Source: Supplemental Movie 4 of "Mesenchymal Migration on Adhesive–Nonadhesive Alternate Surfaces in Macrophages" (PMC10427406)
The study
The authors place primary peritoneal macrophages, mainly from C57BL/6 mice, on glass patterned with alternating stripes of adhesive fibronectin (FN) and protein-repelling PEG. They film how the cells behave on the two surfaces and study the actin structures and signalling involved.

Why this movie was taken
It is a mechanical test of cells on the patterned surface. A glass electrode on a three-axis oil hydraulic micromanipulator is used to stimulate a cell gently, at about 1 µm per second. One panel: a grey relief-type transmitted-light image with a red overlay. The red bands are most likely dye-labelled FN and the grey bands PEG; this is inferred from their widths (about 20 and 40 µm), as the caption does not say. The tapered object entering from the top is taken to be the electrode. No drug treatment is mentioned. The printed clock runs from 0.00 to 24.95 sec, about 0.05 s per frame; whether it is real or playback time is not stated. Scale bar 20 µm.

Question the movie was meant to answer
How does a cell lying on the PEG region respond when it is gently pushed with the glass electrode?

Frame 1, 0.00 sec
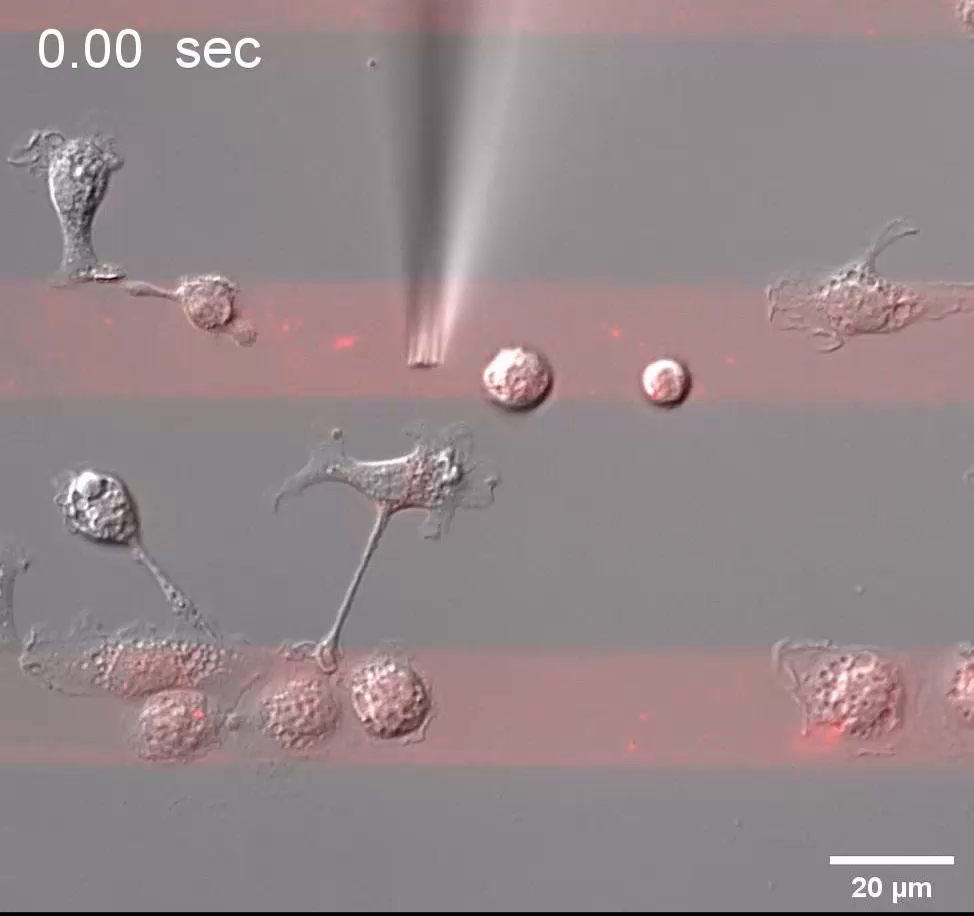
Peritoneal macrophages here choose between two surfaces: fibronectin, which their integrins can grip and couple to actin, and PEG, which resists protein adsorption and should offer integrins little to hold. In other systems, macrophages extend sheets and ruffles by actin polymerisation, while adhesions and myosin set where the body is anchored and pulled. Several cells nevertheless lie over PEG while keeping a process on a labelled stripe, presumably FN.

The likely target, just ahead of the electrode, has its body on PEG, with thin, ruffled sheets at both ends and a straight stalk roughly 25 µm long reaching back to the lower FN stripe, where it ends in a small foot. The stalk's straightness suggests tension, though a still frame cannot prove it. Faint label within this cell may be FN it has taken up or carried along. On FN, some cells are well spread and others, like the two round ones near the electrode, are barely spread.

The electrode tip is over the upper FN stripe and not visibly touching the target, so this is the unperturbed state. The push will test whether the body and its sheets are bound to PEG or merely rest there, held by the stalk: a bound body should resist or deform locally, whereas a tethered one should shift or swing about its foot.

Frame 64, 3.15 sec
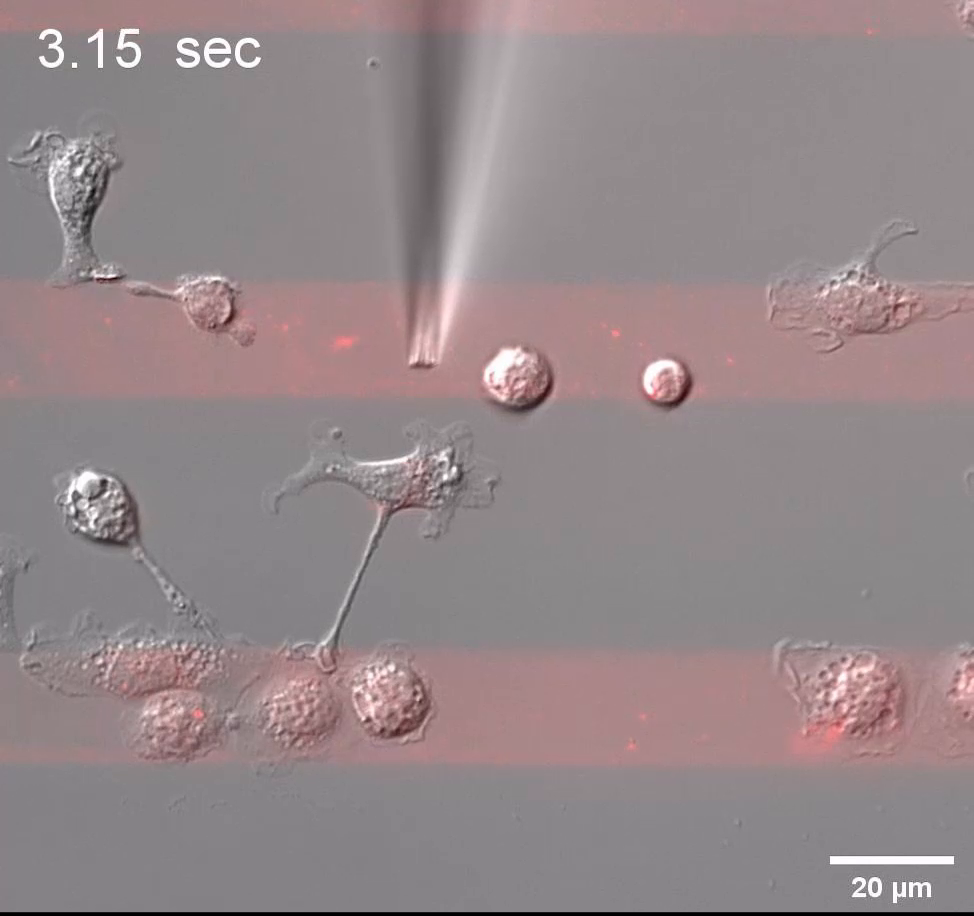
The target macrophage is in mechanical balance before the push: its body, the straight stalk and the foot on the lower FN stripe all hold their positions. The electrode has not advanced toward it, so no load has been applied yet. The sheets' margins look crisper now, but their outlines match, so this is image quality rather than new protrusion. If the clock is real time, that stillness is expected, because macrophage edges in other work typically advance a few micrometres per minute at most, little more than a tenth of a micrometre in three seconds.

This quiet baseline does not tell us whether the body is gripping PEG. A bound body would stay still, but so would one resting loosely and steadied by its stalk. It does mean that a sudden shift once the electrode moves could be credited to the push rather than to the cell's own crawling.

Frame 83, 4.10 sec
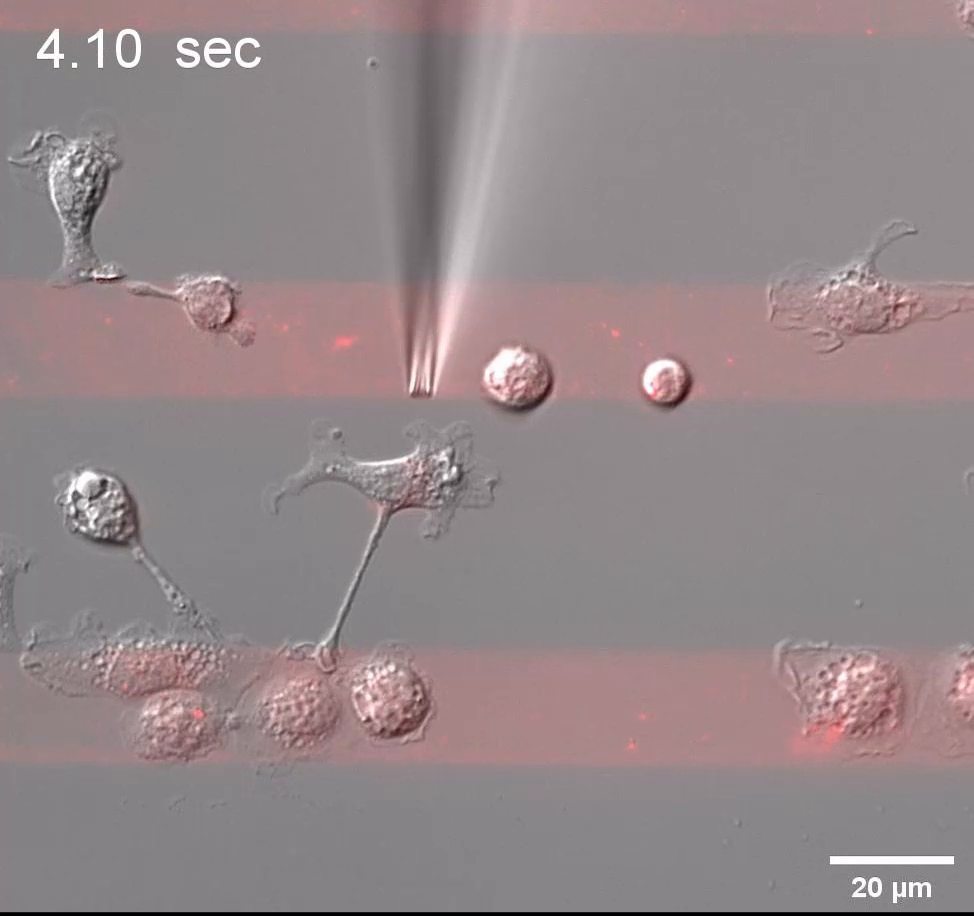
The target macrophage is still unloaded and holds its shape, even though the electrode has begun its approach. The tip advances in two short steps with a pause between them, about 5 µm in total. It stops at the edge of the upper FN stripe, still some 4 to 5 µm short of the nearest ruffled sheet. The body, sheets and straight stalk keep their positions, so liquid pushed ahead of the glass is not enough to move them visibly. The nearby round cell on FN also stays put, although this says little about its adhesion because the glass never touches it.

Five micrometres in under one clock second, mostly in the second step, is well above the stated 1 µm per second. The clock is therefore probably playback time, or the hand-driven motion is uneven. If it is playback, the quiet baseline lasted longer than I assumed, which makes spontaneous crawling a still weaker explanation for any abrupt shift at contact.

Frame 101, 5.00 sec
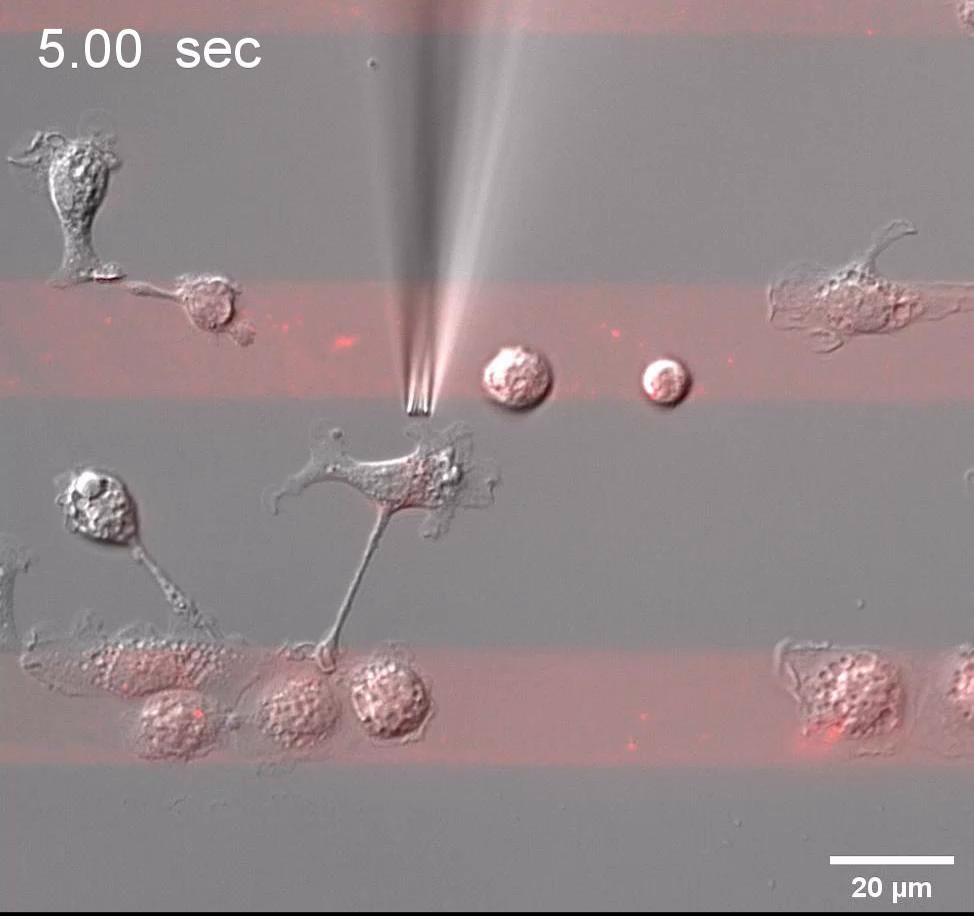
The target macrophage still carries no visible load: its body, ruffled sheets and straight stalk keep their shape and position as the glass closes in. The electrode makes a single advance of about 3 µm between two pauses, leaving the FN stripe and stopping over PEG roughly 1 µm from the nearest sheet. The sheet neither buckles nor draws back, so there is no sign of contact or of a withdrawal response.

That the sheet stays still with glass this close also suggests that the small flow ahead of the tip is too weak to fold it. This does not show that the sheet is attached to PEG, since its own cortical actin could probably keep it in shape against so gentle a flow. The next step of similar size should reach the sheet, and whether the thin margin alone folds or the whole body moves with it will begin to separate local grip from tethering by the stalk.

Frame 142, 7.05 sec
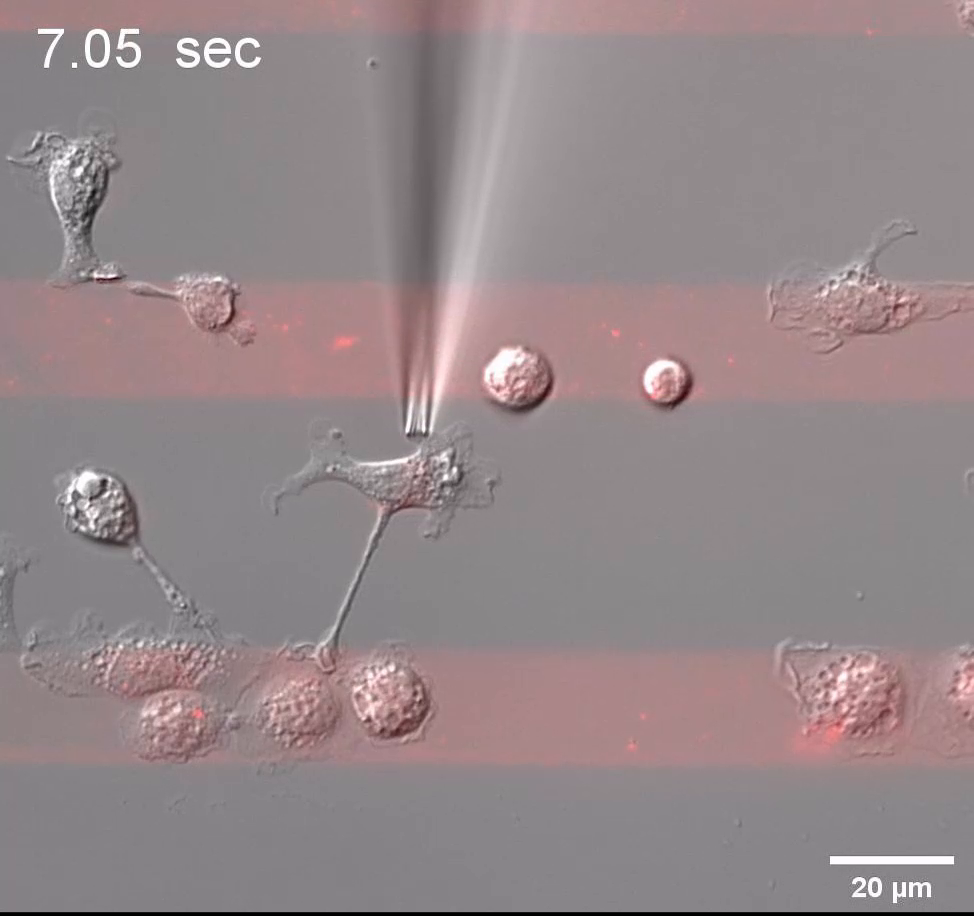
The target macrophage's thin sheet now lies beneath or against the glass, yet the body has not moved. The electrode closed in by about 3.5 µm in three small steps with pauses, and its tip now overlaps the small ruffled lobe it was facing, some 2 to 3 µm short of the thicker body. The sheet just beside the tip, the granular body, the far sheet and the straight stalk all keep their shape and position.

If the tip touches the lobe, the thin margin is probably absorbing the small displacement by bending, since sheets of this kind are flexible and need not pass much force to the body. Equally, the glass may be passing above the lobe, because overlap in this view does not prove contact. The cell also shows no withdrawal. The body's stillness is therefore not yet evidence of grip on PEG; that needs a push on the body itself.

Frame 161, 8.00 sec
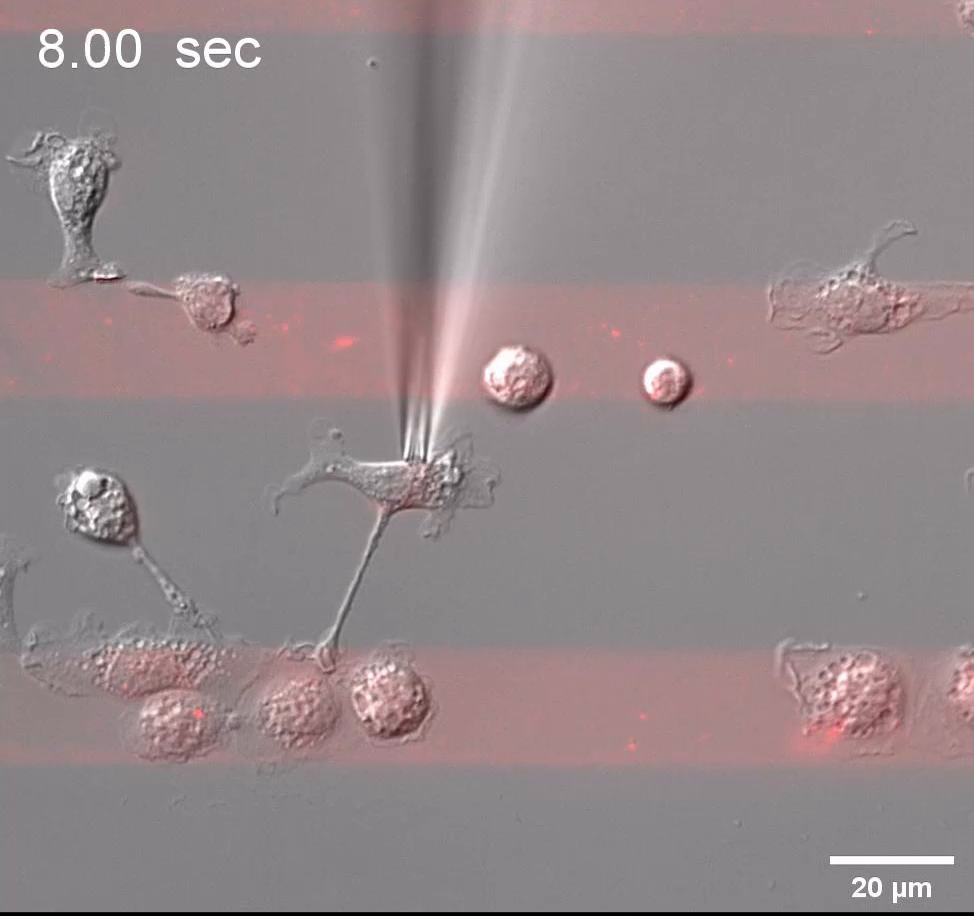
The target macrophage now takes the glass on its thicker body and yields slightly along the near margin, while the cell as a whole does not give way. The electrode advances about 2 µm, pauses, then moves about 2 µm more to meet the body. The ruffled lobe that faced it is no longer visible and is probably folded or compressed, and the thin sheet alongside gains a straight crease running from the tip.

The margin beside the tip, which had curved up toward that lobe, is now flat. It starts to flatten while a gap to the thicker body is still visible, and it has dropped by about half a micrometre just outside the glass, so hiding by the glass cannot be the whole explanation. The lobe probably passes the push on to the actin cortex at its root.

The granular body shifts by only about 0.1 µm, and the far sheet, the straight stalk and its foot on the presumed FN stripe keep their places. The force is so far taken up locally rather than swinging the cell about its foot. That could reflect attachment to PEG, a stiff stalk resisting compression, or simply too little force yet.

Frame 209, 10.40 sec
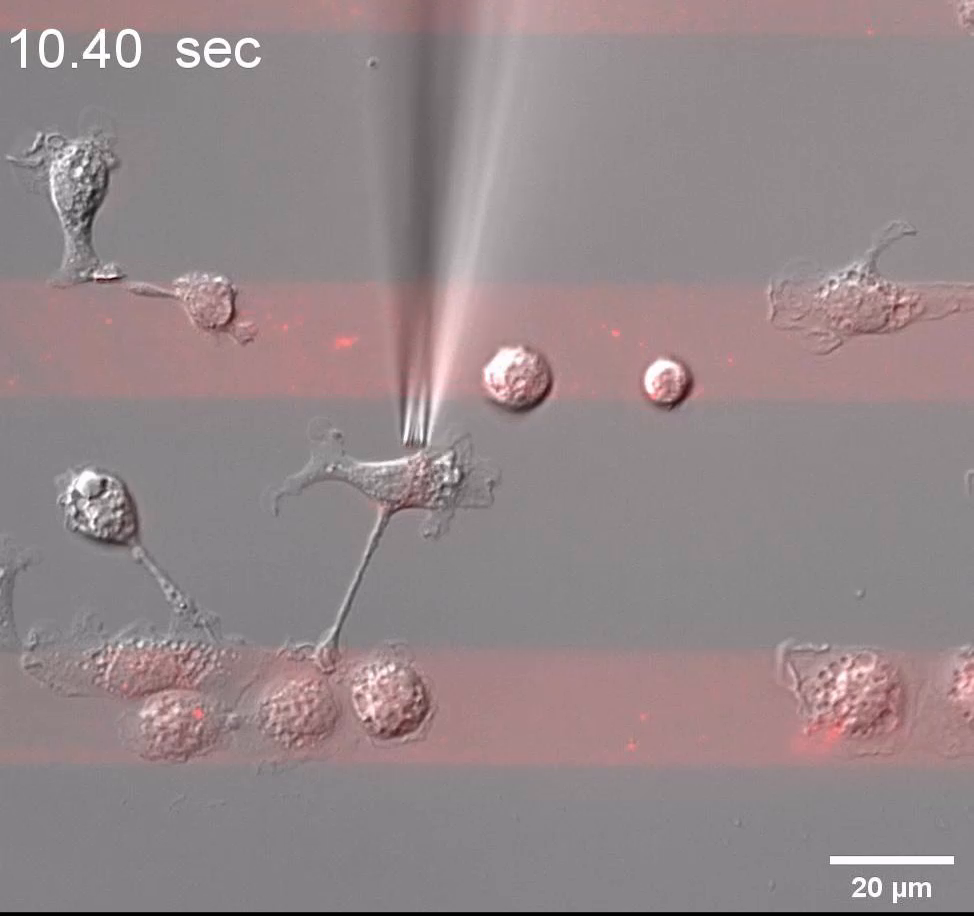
The target macrophage tolerates about two clock seconds with the glass resting at its margin, then is relieved as the electrode backs off about 2.5 µm. Through the hold, its body, far sheet, straight stalk and foot keep their positions, with no creep away from the tip and no active withdrawal.

Once the glass retreats, the near margin rises again toward the ruffled sheet, to within about 0.2 µm of where it lay before contact. The flattening therefore reversed with the load, as expected if the membrane and its actin cortex had been bent elastically. The cell is not visibly dragged along and no strand is clear, although the margin rises to a small point beneath the edge of the tip, so a weak hold on the glass cannot be excluded.

The intact shape argues against damage or collapse, but this light touch does not settle whether PEG holds the body. The retreat means the decisive larger push has yet to come.

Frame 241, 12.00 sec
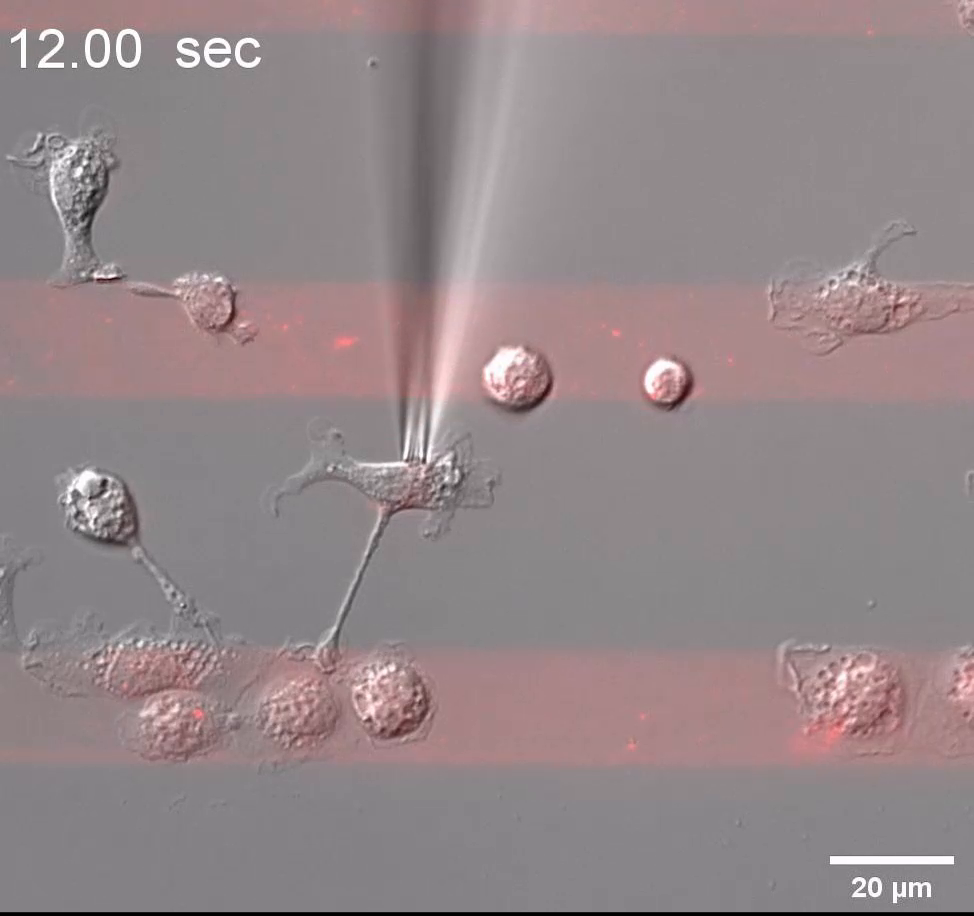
The target macrophage again takes a light touch without being carried along. After the relief, the glass backs off about 1 µm more and waits, during which the near margin keeps its gentle rise toward the ruffled sheet. A single advance of roughly 3.5 µm then brings the tip back over the body's edge, where it pauses.

That margin is flat again beside the tip, as in the first approach, dropping by a little over half a micrometre next to the glass. Flattening that returns with the glass and disappears without it fits an elastic actin cortex yielding locally. The granular body, both sheets, the straight stalk and its foot keep their places, and no blebbing or withdrawal appears.

So repeating the approach neither shifts the body nor visibly changes its response. Any force is still too small, or too local, to tell grip on PEG from support by the stalk.

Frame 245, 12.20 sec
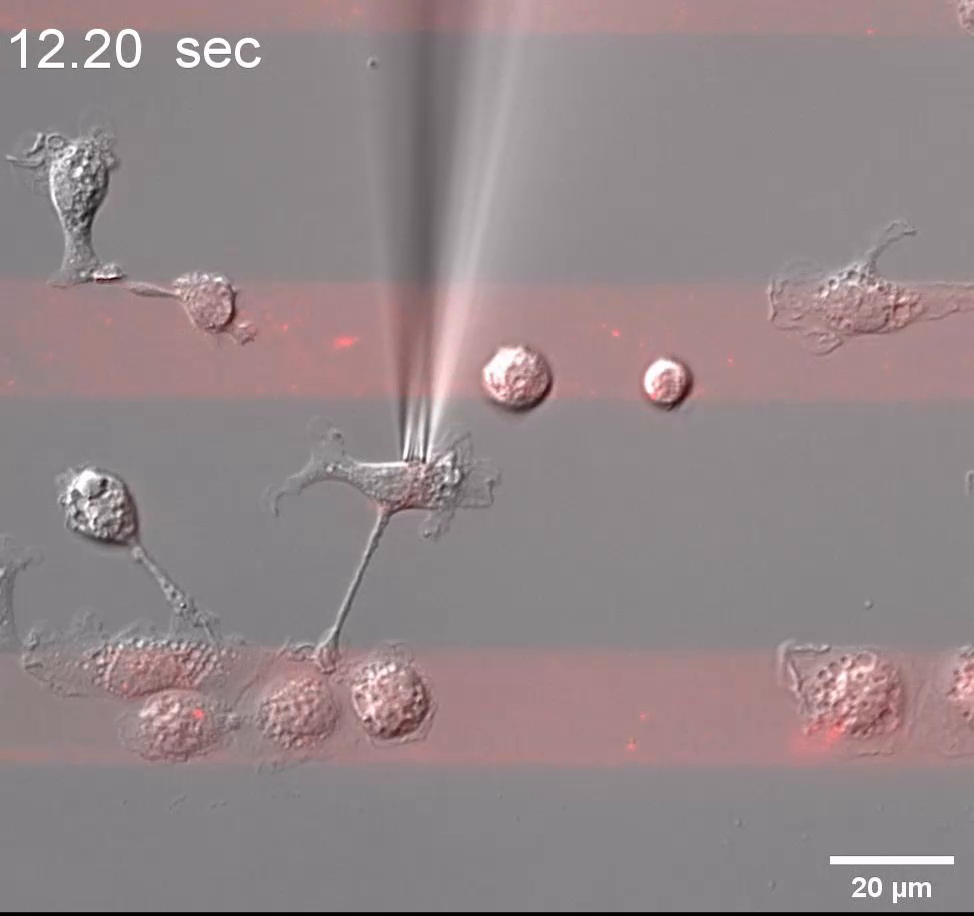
The target macrophage does not visibly change: with the glass paused over its near margin, the flattened edge, granular body, ruffled sheets, straight stalk and foot all stay where they were.

The light load on the margin is already balanced, since neither the margin nor the body drifts away from the glass after the advance stops. Only 0.2 clock seconds pass, though, so slow viscous creep of the cortex or an active response through actin and myosin would probably not show yet. The stillness fits a lightly loaded, elastic margin, and it adds nothing on whether PEG or the stalk holds the body.

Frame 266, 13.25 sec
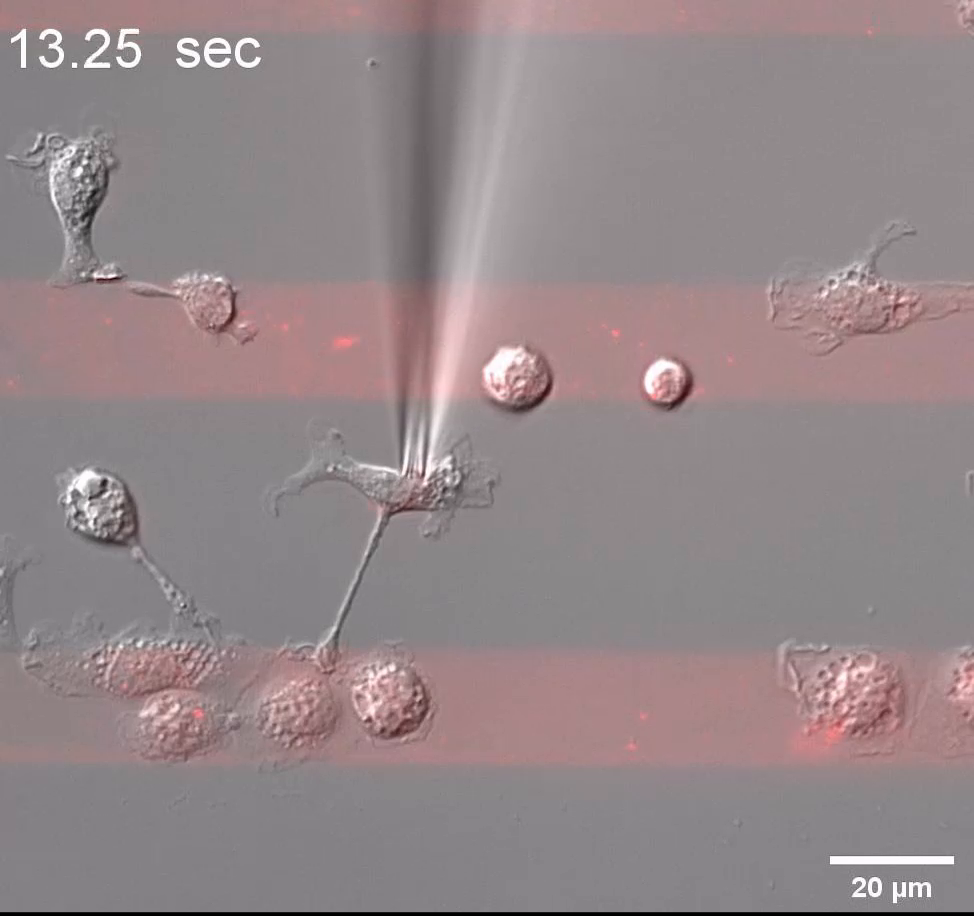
The target macrophage now clearly takes the push and yields locally. As the electrode advances in two steps of just over 1 µm each, separated by a pause, the near margin bends from flat into a shallow V pointing at the tip. The body beneath the tip narrows while its far margin stays almost in place. Because the margin beside the tip tilts inward too, hiding by the glass cannot explain it, so the idea that the tip merely slides above the cell is much weaker. The edge leading to the dent is straight, as if the membrane and its actin cortex were being drawn taut.

Both ruffled sheets and the foot keep their positions, and the stalk stays nearly straight, with at most a submicrometre shift at its top. A body held only by its stalk should probably translate, or buckle so slender a support. The fixed ends therefore hint at some hold on PEG, perhaps through the sheets, though a soft body under little force could look similar.

